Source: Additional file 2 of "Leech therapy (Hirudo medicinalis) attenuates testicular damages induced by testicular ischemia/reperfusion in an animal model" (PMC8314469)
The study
The authors twist the left testis of adult male rats by 720 degrees for 2 h, untwist it for 2 h, and test whether applying a medicinal leech (Hirudo medicinalis) to the scrotum before untwisting affects the testis and sperm. The three groups are sham-operated, torsion/detorsion, and torsion/detorsion plus leech.

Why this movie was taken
It is the sham-operated example in a set of three motility movies, one per group. In sham rats the left testis was exposed and put back without torsion. The posterior part of the left epididymis was cut in RPMI 1640 medium and kept at 37 °C for 10 min so that sperm drained out. According to the methods, motility was examined by phase-contrast microscopy at x400; no fluorescent marker or stain is described for this step. There is a single circular field of view, and the label "Sham" is printed in some frames. Sperm were classed as progressive, non-progressive or immotile. No scale bar, clock or frame interval is given.

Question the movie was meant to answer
How do epididymal sperm from sham-operated rats move, if at all, and how do individual sperm fit the three motility classes?

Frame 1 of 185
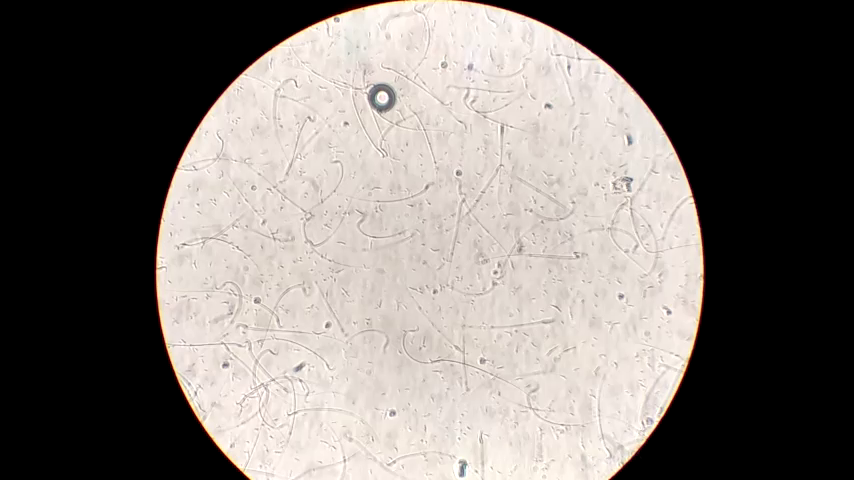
These are rat sperm released from the cauda epididymis, where they are normally stored mature but quiescent. Each cell has a sickle-shaped head carrying the nucleus and acrosome, and a very long flagellum. In the flagellum, dynein motors slide the axonemal microtubules, with stiff outer dense fibres beside them and mitochondria wrapped around the midpiece. In other work, dilution into bicarbonate- and calcium-containing medium raises cAMP and activates protein kinase A, which starts the beat; ATP from mitochondria and glycolysis sustains it. Torsion followed by detorsion is expected to harm sperm through ischaemia and oxidative damage, so this untwisted testis supplies the baseline.

Many sperm lie dispersed in the medium, with hooked heads plainly visible on several, and most flagella look continuous with their heads. Some flagella are nearly straight and others hold wide arcs, as expected for cells caught at different beat phases, but an immotile sperm can also rest curved. Several cross or touch, which could hinder their swimming. Small rods and specks crowd the medium between them; they may be debris or bacteria, which this frame cannot resolve. No sperm can yet be classed: progressive cells must change position, non-progressive ones must beat without advancing, and immotile ones must keep their shape.

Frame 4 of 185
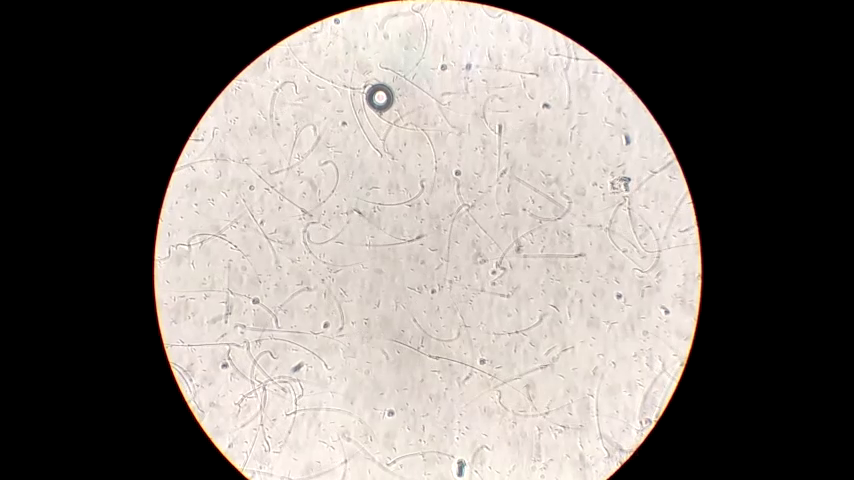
Many of these sperm are motile. Their flagella bend and unbend within a few frames, while the small rods around them keep nearly the same arrangement, so the sperm are moving actively rather than being carried by flow. Near the centre, one sperm with a strongly bent front end straightens and its flagellum swings to a new line; to its lower right, a nearly straight flagellum becomes an arc while its head stays roughly in place. Such reversals probably reflect dyneins on opposite sides of the axoneme taking turns to slide the microtubules, with the stiff outer dense fibres spreading each bend into a wide arc.

Other sperm, including several beside the air bubble and at the lower left, keep their curvature and are candidates for the immotile class. Among the beating cells, net advance is not yet established, so progressive and non-progressive sperm cannot be separated. With no frame interval given, beat frequency is also unknown.

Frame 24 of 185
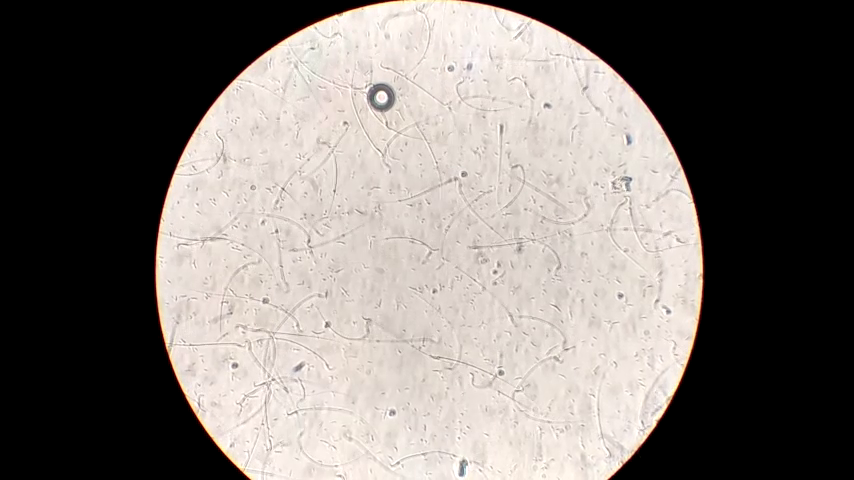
Motile sperm now begin to separate into two classes. Beside the crowded cluster, one cell's front end flexes to one side, straightens and flexes again while its head leads away from a round particle that barely moves. Bend reversals therefore seem to be giving this cell net thrust, making it probably progressive. Within the cluster, other flagella sweep through wide arcs around a shared crossing point without clear escape. These cells still have working dyneins and ATP, so adhesion or entanglement could explain their lack of progress, rather than a weak motor. They behave as non-progressive for now.

Several cells between and beside them hold the same curve in the same place throughout, strengthening their immotile classification. My earlier remark about flow needs tempering: some suspended particles drift slowly the same way, and one sperm moves along with little change of shape, perhaps carried passively. Displacement alone therefore cannot prove progressive swimming; it must come with beating and exceed this drift.

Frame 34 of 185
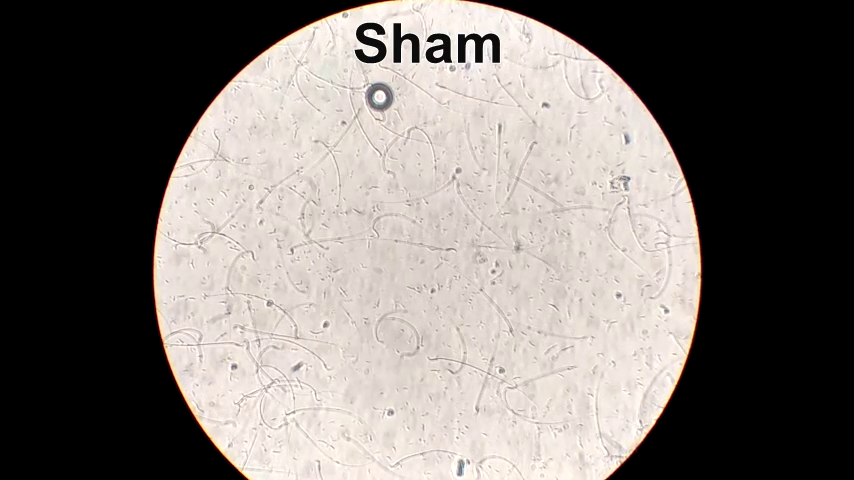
Several sperm go through large bends without travelling far, so strong flagellar motors do not guarantee progress. Below the air bubble, one sperm straightens, then within about three frames its front end folds over into a hook while the rear of the flagellum stays almost where it was; a second sperm beside it supplies the other limb of what looks like a tall arch. In the lower centre, another tightens from an arc into a nearly closed ring. Dynein activity probably dominated one side of the axoneme long enough to build these one-sided bends; the ring could be a turning phase or a failure to reverse, so that cell stays unclassified.

Two flagella meet at a round particle near the centre. They change curvature while that end stays held, and late in the interval the particle shifts more than its neighbours, as if tugged. This supports adhesion as one cause of non-progressive movement. Beside the bubble, other sperm keep their shape, strengthening their immotile classification. Most round particles barely move, so flow is not driving these bends.

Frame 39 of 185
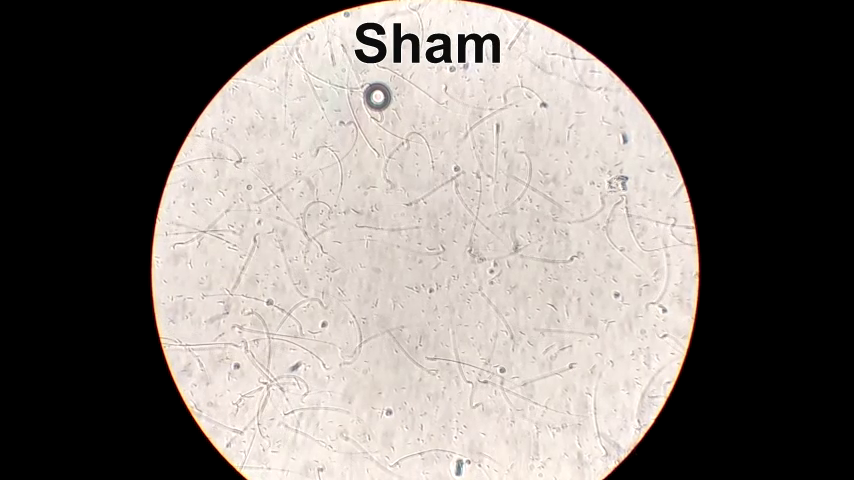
The ringed sperm in the lower centre now releases its tight bend: the ring fades and opens within a few frames, leaving shallower curves in its place. That favours a transient one-sided bend, with dyneins on the opposite side probably taking over, rather than a permanent failure to reverse. It could also have rolled out of the focal plane, and neighbours crossing there make any net travel uncertain.

At the left, above the crowded cluster, another sperm's hooked front end swings and straightens while its rear barely shifts. It pivots like a tethered cell, so it is working but non-progressive. One flagellum at the central particle likewise straightens with its end still close to it, again consistent with adhesion.

The two sperm that outline the tall arch below the air bubble behave differently. One keeps its front hooked over, so after its earlier fold it may have paused; the other straightens its front and hooks it again within about five frames, so its motor is cycling. Several flagella at the lower right and beside the bubble also keep their curves, remaining the strongest immotile candidates while neighbours beat in the same medium.

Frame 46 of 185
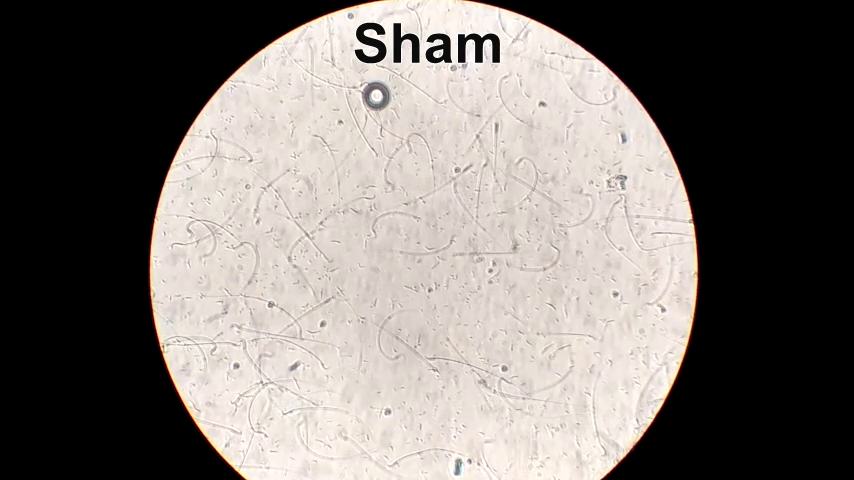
The left-hand sperm show that beating in place can be vigorous. Above the crowded cluster, one flagellum goes from nearly straight to a wide arc and back to nearly straight, with its head ending only slightly displaced. That is probably one bending cycle, with opposing dynein sets active in turn, so the motor reverses normally yet yields little advance. Neighbouring crossed sperm fold from straight lines into hooks while staying together, and another there curves along much of its length with its front still close by. Round particles between them hardly move, so these bends are active. Contact with neighbours or the glass could explain the tethering, and these cells remain non-progressive.

Near the centre, another straight sperm becomes an arc and its head shifts modestly; one bend is too little to call it progressive. In the tall arch below the bubble, one sperm still holds its hooked front, extending its apparent pause: since it bent earlier, it is not simply immotile. Its partner straightens and hooks again beside it, so the two share the same medium but not the same state. Flagella close to the bubble also keep their shape.

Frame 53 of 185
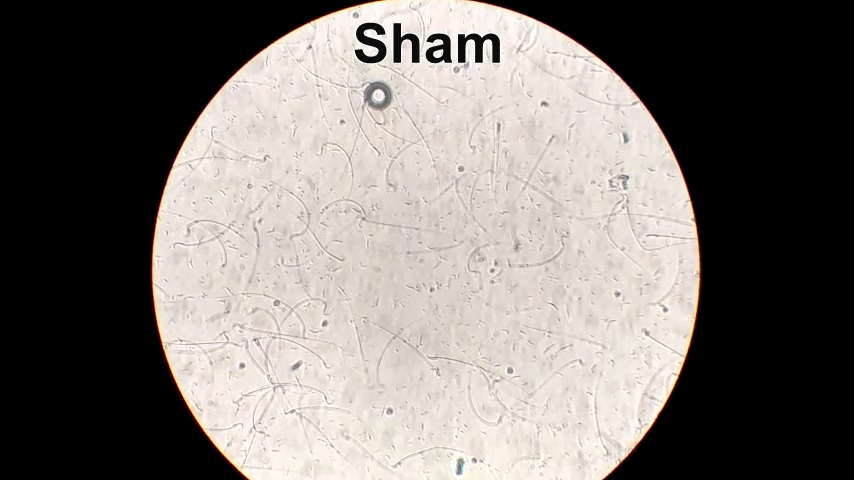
The tethered sperm at the left split the beat into its two halves. Beside the crossed cluster, one cell steadily folds its straight front into a tight hook while its rear stays put, building a one-sided bend. Above it, another does the opposite: its arc unwinds to nearly straight, its head swings across, and it begins to curve again while its rear barely moves. Opposing dynein sets are probably taking turns, with thrust spent pivoting about a held tail, so both remain non-progressive.

At the star-shaped crossing, a flagellum straightens and then arches the other way without leaving, as expected if it is stuck there. Two long curved flagella just above keep their shape while these neighbours beat, strengthening their immotile classification.

Below the bubble, the sperm that had kept its front hooked over unfolds within about two frames into a nearly straight line, so its long pause has ended. The second sperm of the arch stays in place and keeps straightening and hooking as before. Particles drift only slightly, and these few frames are too short to show any new cell advancing.

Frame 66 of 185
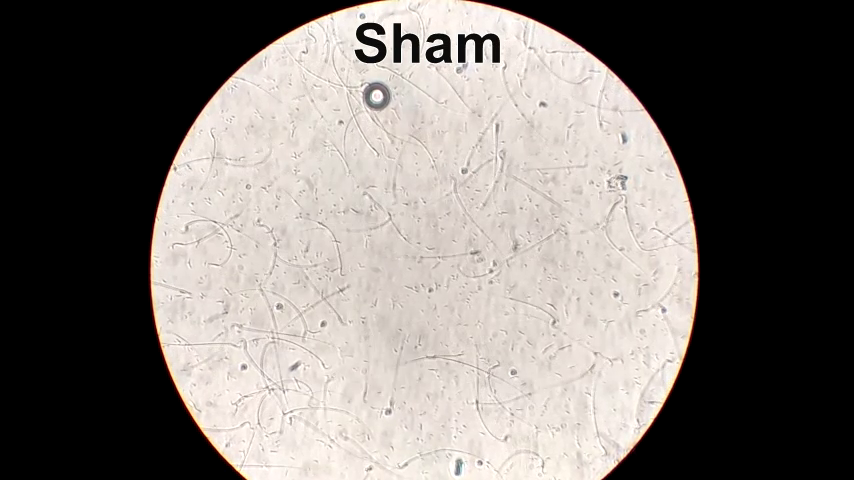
Some tethered sperm now show a repeating beat, so their motors are cycling and not just twitching. Above the crowded cluster, the cell that was building a tight hook straightens, hooks again about nine frames after the first hook, and is straight once more at the end, with little net advance. A flagellum at the star-shaped crossing straightens and re-arches at a similar pace. Opposing dynein sets are probably alternating with adequate ATP, leaving adhesion or entanglement as the likelier limit. Both stay non-progressive; the camera may also miss faster beats.

Beside the central particle, another cell keeps a broad curve for most of the interval, then straightens within a few frames while its far end hardly moves. A held bend can therefore be a pause, so short stillness does not prove immotility. The two long curved flagella above the star keep their shape through both neighbouring cycles, making them stronger immotile candidates.

A beating sperm left of the debris is now sliding behind the V-shaped pair. Its hooked head lies farther toward the pair than at the same beat phase some twenty frames ago, by more than the slow particle drift, so it is a candidate progressive cell.

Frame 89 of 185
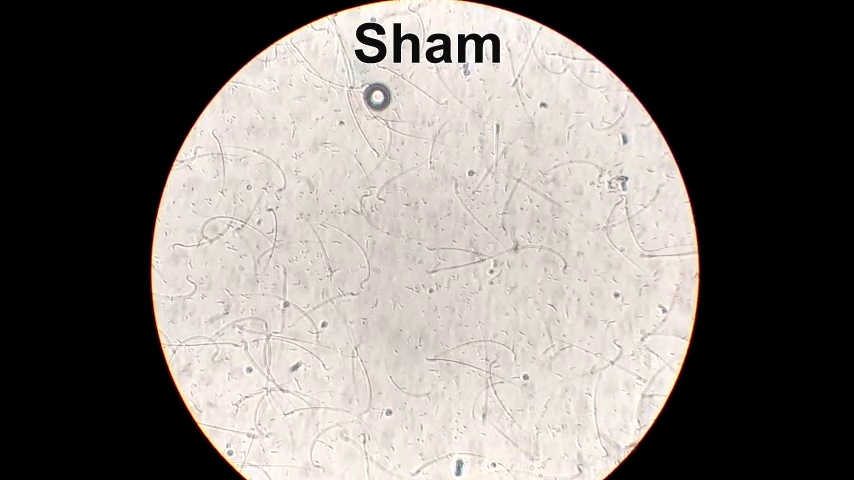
Several tethered sperm at the left are now beating rhythmically. Near the edge of the field, one cell keeps its hooked head in place while its flagellum bows and straightens, returning to a similar shape about every twelve frames. The looped flagellum below it folds and opens repeatedly too. Such repetition suggests that dynein switching is steady and ATP adequate, although undersampling could hide faster beats elsewhere. Head contact with the glass probably turns thrust into pivoting, so the first cell is non-progressive.

The flagellum crossing it reaches back to the field edge, where any hold on its rear is out of sight. Its free head swings across as the curvature passes from one side, through nearly straight, to the other, showing that this axoneme can bend both ways. It gains little ground here and stays unclassified.

True progress appears beside the debris. The sperm that was sliding behind the V-shaped pair comes out on the far side still hooking and straightening, its whole front section carried past the pair several times faster than the drifting particles. Dynein-driven waves are giving this free cell sustained thrust. The V-shaped pair and one long curved flagellum above the star-shaped crossing keep their form meanwhile, strengthening their immotile classification.

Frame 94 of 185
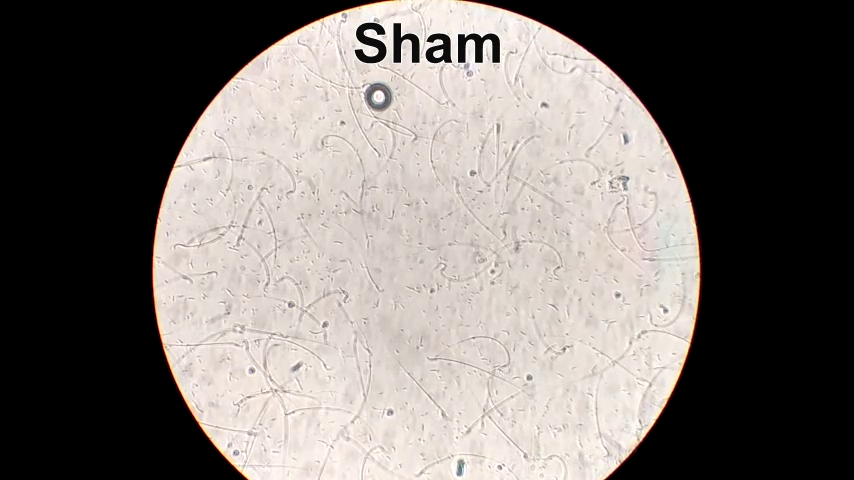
The tethered sperm are beating out of step, so each axoneme is probably running its own dynein cycle and not being pushed by a shared current. Above the crowded cluster, the cell that had been straight folds its front into a rounded hook over a few frames while its rear stays near the same round particle, repeating its earlier behaviour. Farther left, a looped flagellum rises into a broad open arc, then collapses into a narrow loop while its hooked head stays put. At the central particle, a nearly straight flagellum curls into a hook with one end still close to the particle. All three work but remain non-progressive.

In the lower centre, another sperm unbends from a shallow curve to a straight line and its head end advances modestly; one straightening stroke could do that, so it is not yet progressive.

The long curved flagellum above the star-shaped crossing and the V-shaped pair beside the debris still hold their form, remaining the best immotile candidates.

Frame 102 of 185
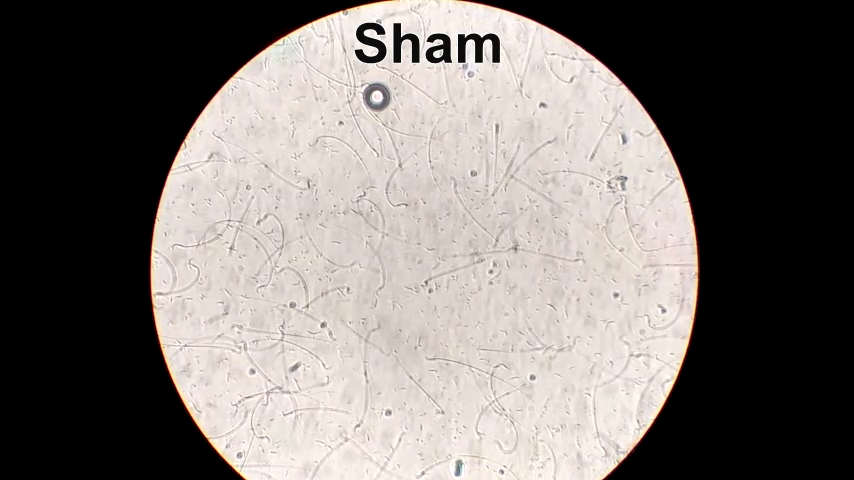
Two sperm tethered at the central particle unbend almost together, showing two working motors held at one point. Early in the interval their flagella are curved; within a few frames both are nearly straight, their free ends far apart and the other ends still at the particle. Chance phase overlap or a mechanical pull through the shared anchor could explain the match, so it is not evidence of true synchrony.

Above the crowded cluster, the hooked cell straightens and hooks again in about eight frames, close to its earlier pace, so its dynein cycle remains steady. Below the air bubble, a sperm deepens its bend into a U over about seven frames as its head swings across, then straightens within about a frame. The slow build and quick release look like one asymmetric beat, with the opposing dyneins taking over abruptly. These tethered cells remain non-progressive.

The straight sperm in the lower centre keeps its shape and gains no ground, weakening its case for progressive swimming. The V-shaped pair and the long curved flagellum above the star still hold their form, supporting immotility.

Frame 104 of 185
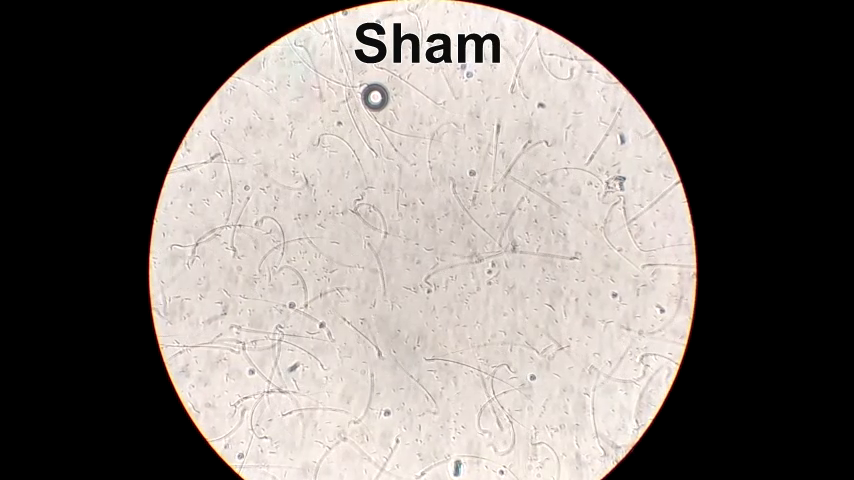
The two sperm held at the central particle no longer bend together, so they probably run independent dynein cycles. One flagellum stays nearly straight, while the other's free front curls into a hook within two frames. This favours chance overlap for their earlier joint straightening, though a pull through the shared anchor remains possible. Both remain non-progressive.

Between that particle and the debris, another sperm folds its nearly straight front into a rounded hook while its rear barely shifts, so its bending starts in the front part of the flagellum. Below the air bubble, the remaining U-shaped bend disappears by the next frame and straighter lines are left; it either opened or left the focal plane, and either way these changes are fast for this frame spacing.

The V-shaped pair beside the debris keeps its form, still supporting immotility. Particles and field edge shift slightly together, so small displacements here are not swimming, and no sperm becomes securely progressive.

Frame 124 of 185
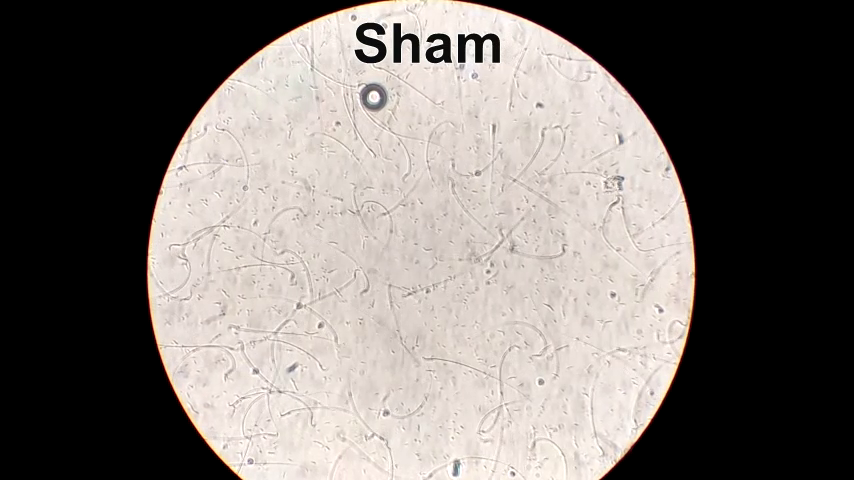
A probable progressive sperm now stands out between the air bubble and the left-hand tethered cells. Its front end alternates between an upward hook and a nearly straight line, and each time the hook returns the head lies farther toward the centre, gaining roughly a quarter of a visible flagellar length by the third hook, while a nearby round particle barely moves. Comparing matching beat phases means that straightening alone cannot explain the gain, so dynein-driven bending is probably yielding net thrust. The cell looks faint, probably just out of focus, so its identity is likely but not certain. Two more sperm swim side by side between the upright still flagellum and the debris, hooking and straightening as both heads move steadily away from that still cell.

At the field edge, another sperm bows, straightens and bows again within about seven frames, with its head nearly fixed, which fits tethering with a working, cycling motor. At the central particle, the flagella have swapped states, the left one straightening and the right one hooking, supporting independent beating. The V-shaped pair stays unchanged, still the best immotile candidate.

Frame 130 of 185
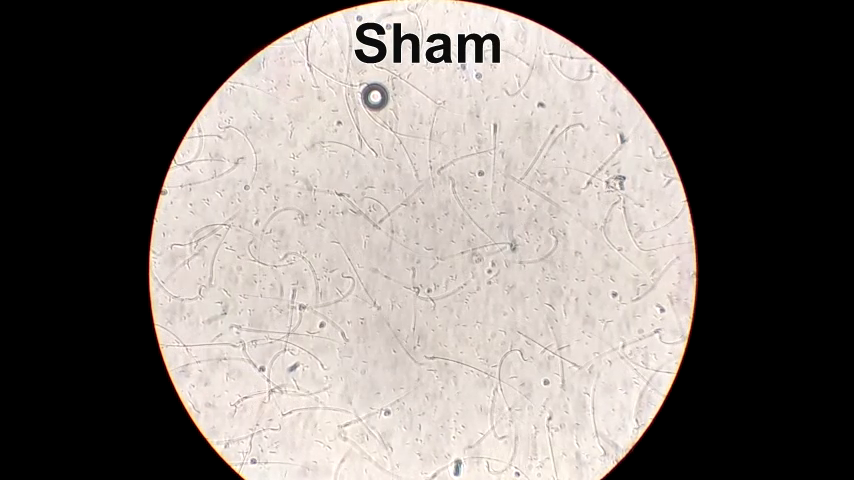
Fast bend reversals continue in the tethered sperm. Between the star-shaped crossing and the nearby round particle, one flagellum's front stands upright, is bent aside a frame later and is upright again the next, so for this cell the camera probably catches only scattered phases of its dynein cycle. Paces I gave earlier, such as eight or twelve frames per cycle, could be aliases of faster beats, although the head-held cell near the edge sweeps smoothly from frame to frame and its pace is probably real.

The sperm at the field edge straightens for a few frames and then bows once more, repeating its cycle in place. Beside the round particle, a straight flagellum curls upward with its rear still held, while a sperm crossing it unbends and its head moves slightly outward; one stroke cannot make that cell progressive.

The probable progressive sperm now overlaps other flagella near the centre, so further advance is hard to check. The V-shaped pair below the debris and a long curved flagellum at the lower right keep their shape throughout, the former still the strongest immotile candidates.

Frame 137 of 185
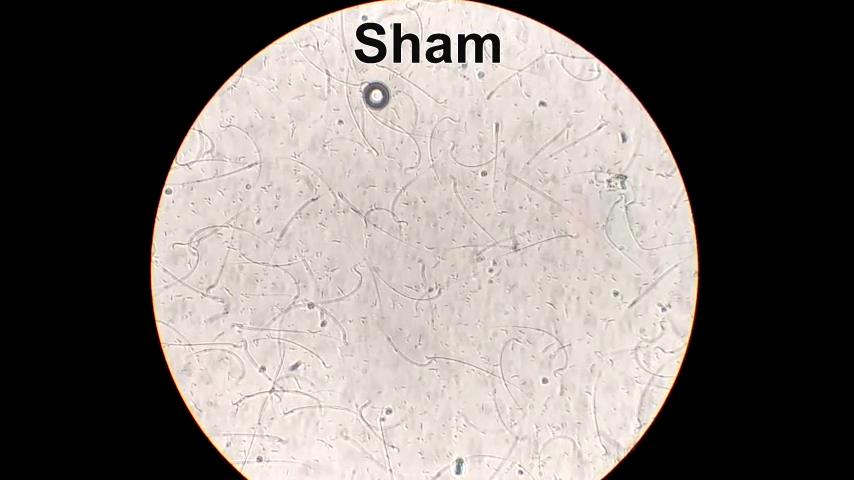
The tethered sperm pass from bend to release at individual times, as expected if each axoneme switches its dyneins independently. The sperm at the field edge, bowed at the start, opens within about two frames into a nearly straight line, its head sliding slightly outward, and stays nearly straight, one more turn of its repeated bowing. At the star-shaped crossing, a hooked flagellum also unfolds, while nearby another drops from a shallow arc into a downward hook and holds it.

The flagellum that stood upright beside the round particle sweeps its free front over toward that particle, with its rear held. At the central particle, the right-hand flagellum unhooks to straight. All are working but non-progressive.

The leading sperm of the pair that swims between the upright still flagellum and the debris hooks again with its head clearly farther on than at its hook about eight frames ago, by several times the particle drift, so it is progressing. The probable progressive sperm near the left shows an arch among crossing flagella, so its advance is hard to check. The V-shaped pair is still unchanged, supporting immotility.

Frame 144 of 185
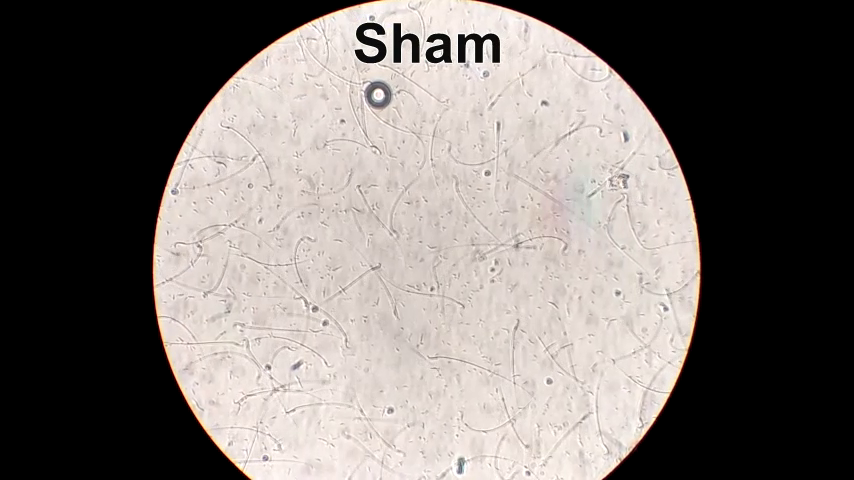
Bends are being built in some sperm while others release theirs, as expected if each axoneme runs its own dynein cycle. To the left of the debris, one straight flagellum curls its front into a hook over about four frames, while its near-parallel neighbour stays straight. Below them, another hooks its front about the crossing point that still holds its rear. Over the same interval, an arched sperm in the lower centre opens to a nearly straight line, and the hooked cell beside the left-hand round particle unbends toward the centre. Their heads move more than the slight shared drift, but a single straightening stroke can explain that.

At the central particle, a curved flagellum straightens and one end now reaches well past the particle. If this is the same cell, that end was not firmly glued there as I suggested, so adhesion is less certain.

A sperm beside the debris straightens without clear advance. The V-shaped pair keeps its form, still supporting immotility.

